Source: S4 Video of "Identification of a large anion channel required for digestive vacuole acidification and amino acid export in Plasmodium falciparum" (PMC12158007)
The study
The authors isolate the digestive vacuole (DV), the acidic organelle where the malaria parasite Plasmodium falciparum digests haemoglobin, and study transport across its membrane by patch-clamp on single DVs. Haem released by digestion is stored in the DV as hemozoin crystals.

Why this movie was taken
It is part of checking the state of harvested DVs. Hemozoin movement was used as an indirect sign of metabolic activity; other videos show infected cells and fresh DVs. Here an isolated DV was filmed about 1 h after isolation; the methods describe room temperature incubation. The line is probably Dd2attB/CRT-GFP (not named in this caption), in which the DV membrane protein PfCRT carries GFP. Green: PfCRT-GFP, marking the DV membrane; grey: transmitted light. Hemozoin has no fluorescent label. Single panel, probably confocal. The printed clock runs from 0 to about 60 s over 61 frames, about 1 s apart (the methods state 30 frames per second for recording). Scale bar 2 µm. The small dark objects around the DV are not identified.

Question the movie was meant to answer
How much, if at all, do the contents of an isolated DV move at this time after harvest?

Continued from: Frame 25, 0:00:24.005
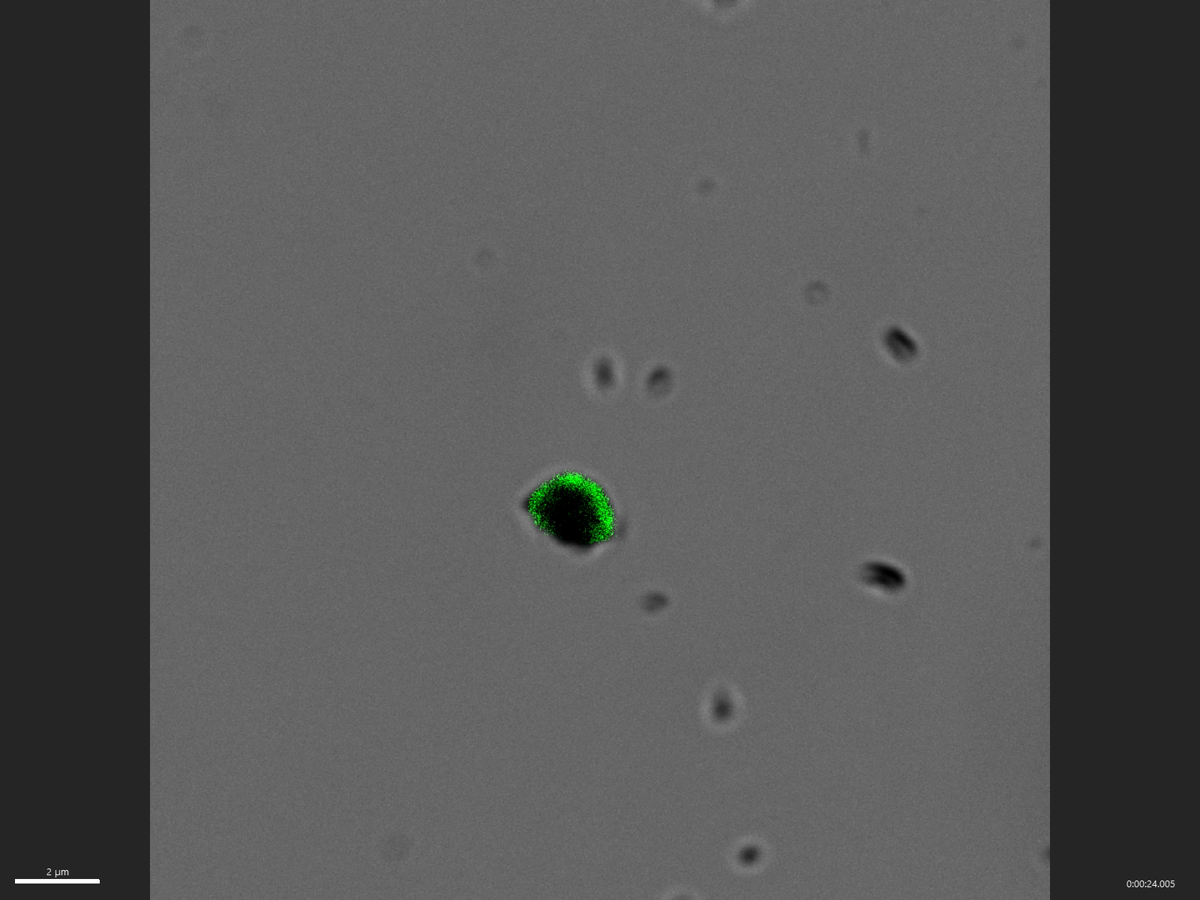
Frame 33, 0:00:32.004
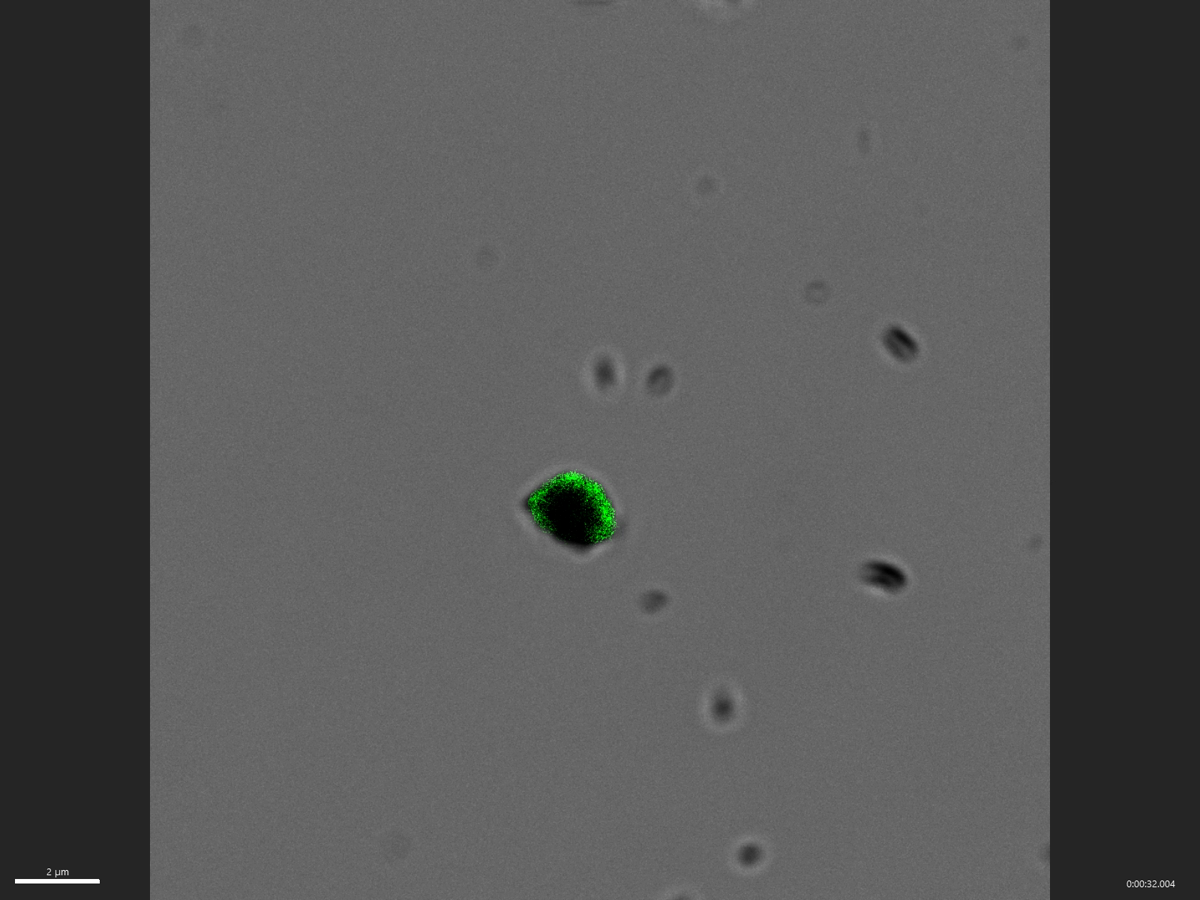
The hemozoin remains locked in place across these eight seconds, the longest gap so far. The lower edge of the mass looks slightly more angular, but it has moved by less than 0.03 µm, and the attached rods change at the same time, showing a clearer pale line along their length, so a small focus drift explains both better than crystal movement. Partway through, the smaller out-of-focus shadow passes directly over the vacuole and on across the field; the vacuole does not stir, so the bath moves even just above it.

This strengthens the case for confinement. With an edge this steady, viscosity alone would have to slow a free mass of this size by far more than a hundredfold relative to water. Packing or adhesion is therefore likelier than a merely thickened lumen, though motions inside the black mass remain unresolved.

The PfCRT-GFP rim keeps its extent but dims by about a tenth, probably from bleaching rather than protein loss. An isolated vacuole has no ribosomes or membrane delivery to replace bleached PfCRT-GFP. The rods' pale line also shows that refraction contributes to their contrast, so darkness alone cannot identify them as hemozoin.

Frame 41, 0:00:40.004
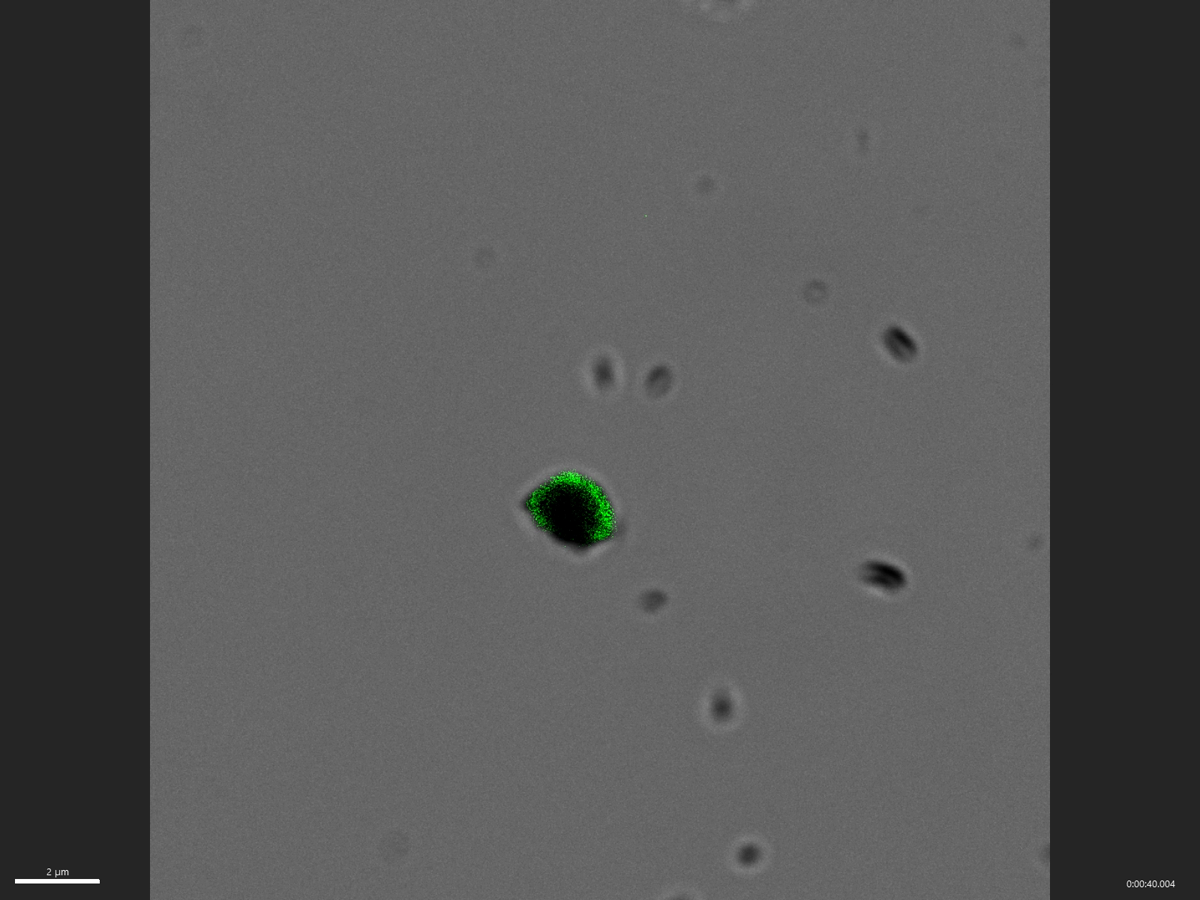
The hemozoin mass stays locked in place over these eight seconds, so about 40 s have now passed without visible tumbling. The PfCRT-GFP rim shifts by only about 0.03 µm, as do the neighbouring bodies, so this is probably stage drift. The rim also dims by about another tenth, with no spread into the gap.

The bath is livelier than before. A small out-of-focus body moves roughly 3 µm in a second before fading, and then a pale ring some 6 µm across, probably a larger body far out of focus, sweeps past the vacuole at about 7 µm in a second. Diffusion cannot move anything that large so fast, so the fluid is flowing or stirred, yet the vacuole does not respond. The small body's shadow breaks into streaks, probably because it moved while the image was being scanned line by line. Fast motion would therefore leave streaks even with one frame per second, yet the vacuole's outline is smooth. The crystals at the edge are therefore probably not jiggling rapidly between frames, which supports packing or adhesion. Crystals deeper inside stay hidden by absorption, and the stillness still cannot show whether the vacuole is sealed or acidified.

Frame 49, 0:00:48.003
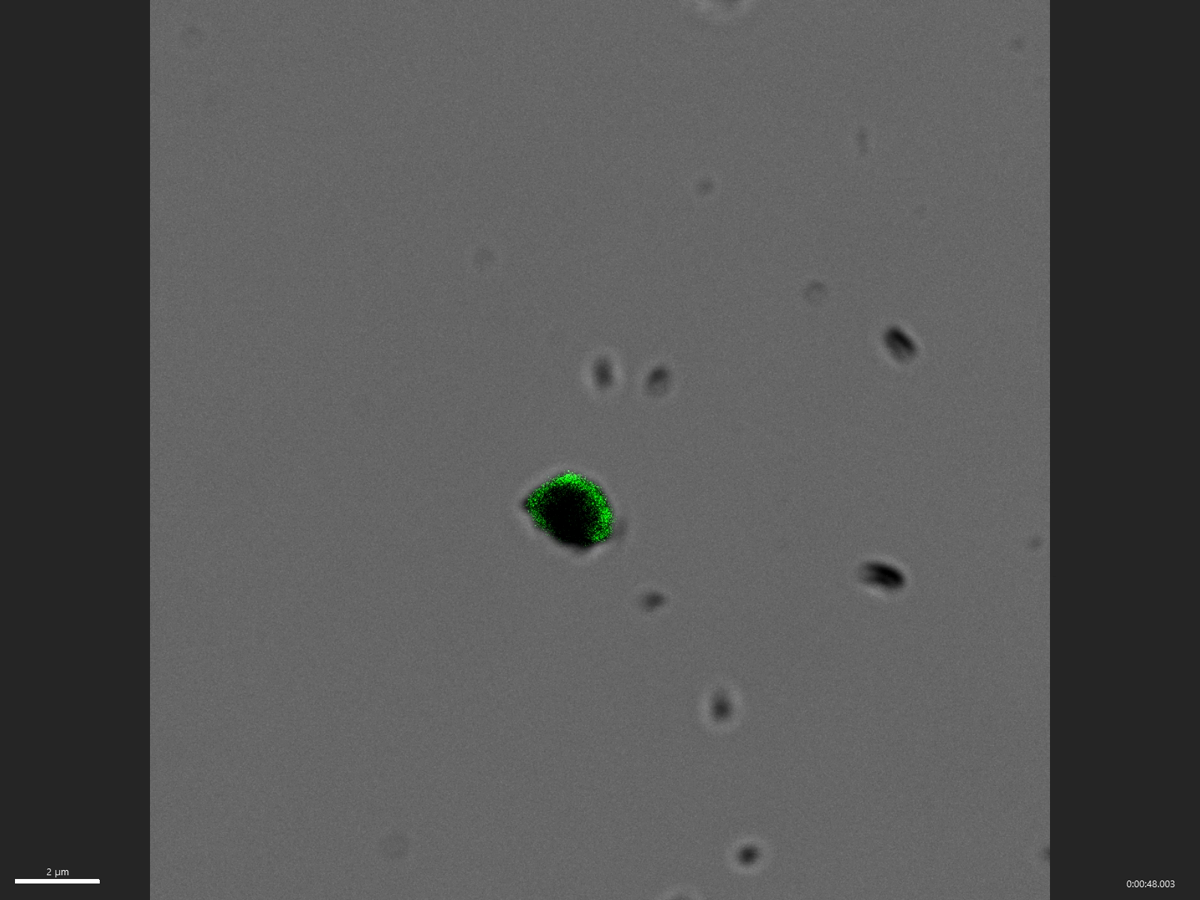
The hemozoin mass shows no tumbling over these eight seconds, so the vacuole's outline has now stayed put for about 48 s. At the start of the interval the large pale ring moves off to the edge of the field at several micrometres per second, without disturbing the vacuole or its neighbours, which again fits firm attachment. The faint flank body is more distinct and sits slightly farther out, by less than 0.1 µm, still without detectable PfCRT-GFP. It looked less distinct in some earlier frames, so focus drift or wobbling of attached material fits better than a steadily growing bleb; the neighbouring bodies also change contrast without moving. The PfCRT-GFP rim dims a little further but keeps its extent, and shrinkage is not shown.

The stillness need not mean the membrane is useless for transport measurements. In patch-clamp, the experimenter sets the voltage and the solutions, which can replace gradients the vacuole no longer makes. That requires membrane able to seal to the pipette and PfCRT that still works; the persistent label shows only that the tagged protein remains. Other isolated digestive vacuoles have kept ATP-dependent transport by another carrier, PfMDR1 (PMC8875337), but this one was not tested.

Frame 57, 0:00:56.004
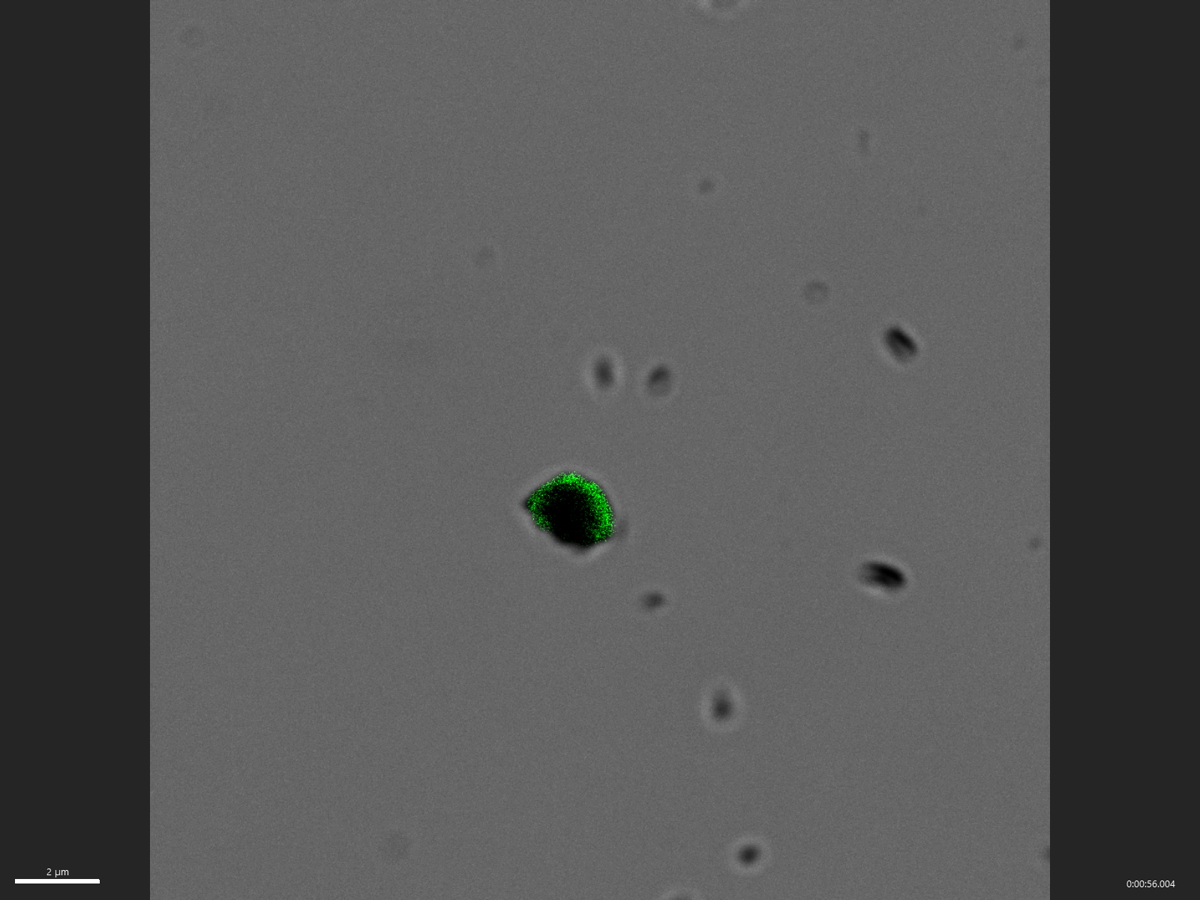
The hemozoin still shows no tumbling, so the crystal mass has now kept its outline for about 56 s. Faint out-of-focus shadows cross the bath, one moving roughly 3 to 4 µm in a second and reversing its course along one axis, while the vacuole and its attached neighbours stay put.

The faint flank body has become less distinct again, which supports wobbling attached material or focus drift over a growing bleb. PfCRT-GFP is sparser all along the rim, by about 7% over these eight seconds, and the ends of the gap fade no more than the rest. The outline of the dark mass there hardly changes, so bleaching explains this better than membrane peeling back.

A minute of stillness in one vacuole cannot show when motion stopped or why. Osmotic swelling would test confinement: crystals held only by lack of space should start to jiggle, whereas crystals stuck together should not. A pH-sensitive dye would test acidity directly. Neither is shown here.

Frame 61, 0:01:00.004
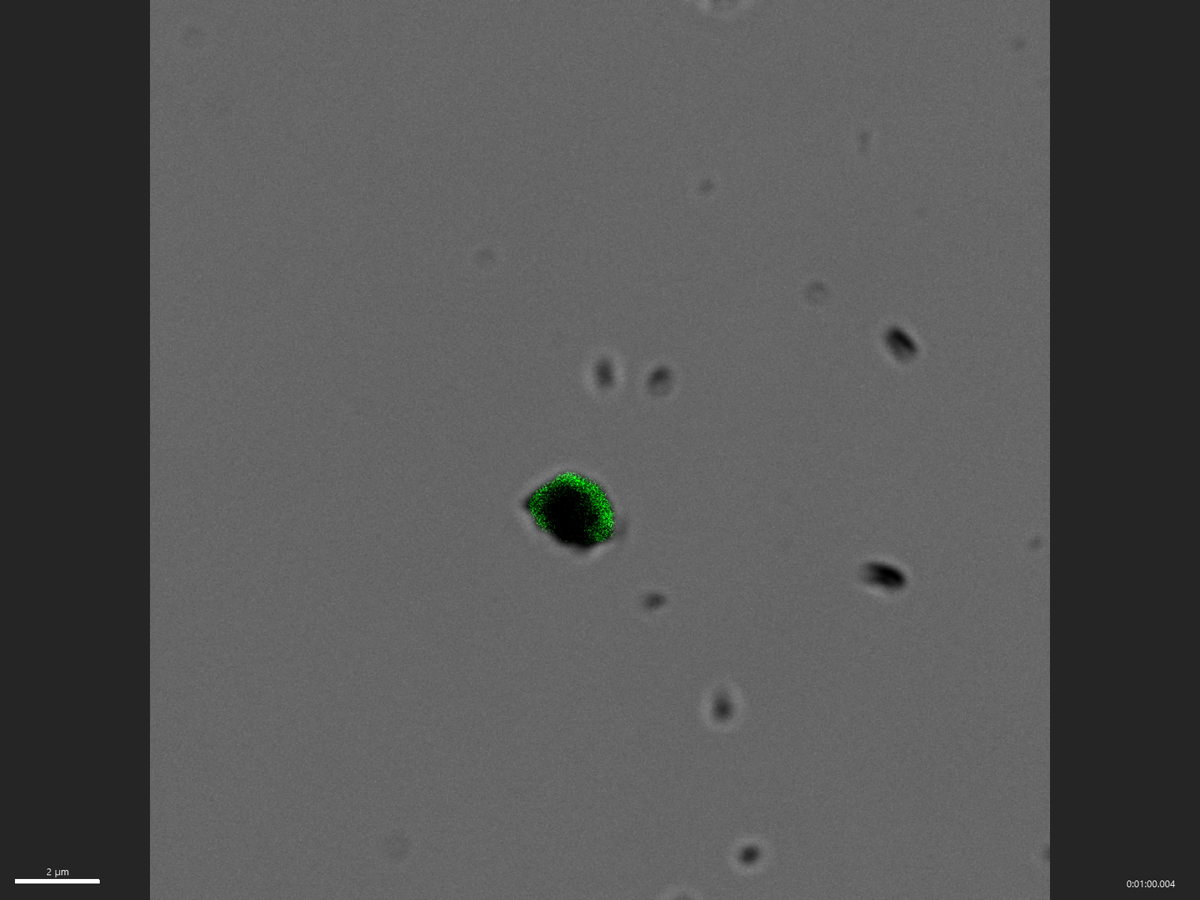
The hemozoin mass shows no tumbling or rearrangement of its outline in these last four seconds, so for the full minute this vacuole's contents have shown no resolvable movement. PfCRT-GFP still covers the same part of the rim, with no visible rupture, swelling or crystal release, although it has lost about 40% of its brightness over the minute. The loss is gradual and spread around the rim, which fits bleaching. A faint shadow appears briefly in the bath, so material outside remains mobile.

The whole vacuole is restrained as well as its crystals. A free body 2 µm across in water would typically turn through a large angle in a minute from heat alone, yet the PfCRT gap keeps facing the same way, which supports attachment to the glass. Attachment alone should not stop the contents: in another film of the study, crystals tumble in a vacuole held on a patch pipette.

The best-supported reading is therefore packed or stuck crystals in a settled vacuole, with metabolic loss possible but unmeasured. The osmotic test I proposed needs a qualification: a leaky vacuole might not swell, so continued stillness would not by itself prove that the crystals are stuck together.

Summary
In the living parasite, the digestive vacuole breaks down haemoglobin in an acidic lumen and stores the released haem as hemozoin. PfCRT, in its membrane, exports peptides (PMC7413254). Crystals typically tumble in intact parasites. Isolation removes the cytosolic ATP supply and haemoglobin delivery, yet the study's film of an isolated vacuole on a pipette shows tumbling, so neither isolation nor attachment alone need stop it.

About an hour after isolation, this vacuole was filled by a dense hemozoin mass, bordered for about three quarters of its edge by PfCRT-GFP. From 0 to 60 s the mass showed no tumbling or resolvable rearrangement, and the vacuole neither turned, swelled nor visibly ruptured. Slight contrast changes from about 14 to 32 s, partly reversed later, also affected neighbouring bodies, so focus drift explains them best. The PfCRT-GFP rim kept its extent but lost about 40% of its brightness, probably by bleaching; the fresh vacuole filmed by the authors dimmed at least as much.

Out-of-focus shadows crossed the bath. One kept a steady course at about 1 µm/s from 0 to 24 s, another passed directly over the vacuole at about 25–30 s, and a larger body swept by at several µm/s around 40 s. The bath was therefore probably flowing while the vacuole stuck to the glass. Its crystals are probably packed or stuck together. Acidity, pump activity, transport and membrane sealing were not measured.

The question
The contents of this vacuole do not visibly move. The movie answers this clearly for movements that reach the edge: the outline stays the same to within about 0.03 µm from 0 through 60 s. In the fresh isolated vacuole filmed at the same rate, the outline changes by about 0.05 µm and the whole vacuole shifts by about 0.14 µm from frame to frame, roughly ten and thirty times more than here. Moving shadows in the bath show that the recording was not frozen.

Motion deep inside the uniformly black mass could be missed, as could rapid vibration that returns to the same place between frames. One vacuole filmed for one minute cannot show when movement stopped, how common this is, or whether metabolism was lost, because packing or sticking would also stop the crystals.

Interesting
1. The crystals show no visible thermal jiggling, which needs no metabolism, and the bright gaps that open and close between crystals in the intact cell and in the pipette-held vacuole are absent. They are probably confined or stuck; I am moderately sure. Filming faster, with brighter transmitted light, from harvest onward, then applying mild osmotic swelling with a sealed-lumen dye, could help separate lack of space from sticking.

2. PfCRT-GFP is missing from the same quarter of the edge throughout. Hemozoin masking, membrane out of focus or a real break could explain this; anchored PfCRT or a diffusion barrier is less likely. I am sure of the gap, not its cause. A lipid dye, z-stacks and an externally added impermeant dye would test these, with electron microscopy to look for a break.

3. A faint flank body, without detectable PfCRT-GFP, stays attached while its distinctness varies, mostly along with focus. It could be debris or PfCRT-poor membrane; I am unsure which. Membrane dye with markers for other parasite membranes could identify it, and gentle washing or a pipette pull could test its attachment.

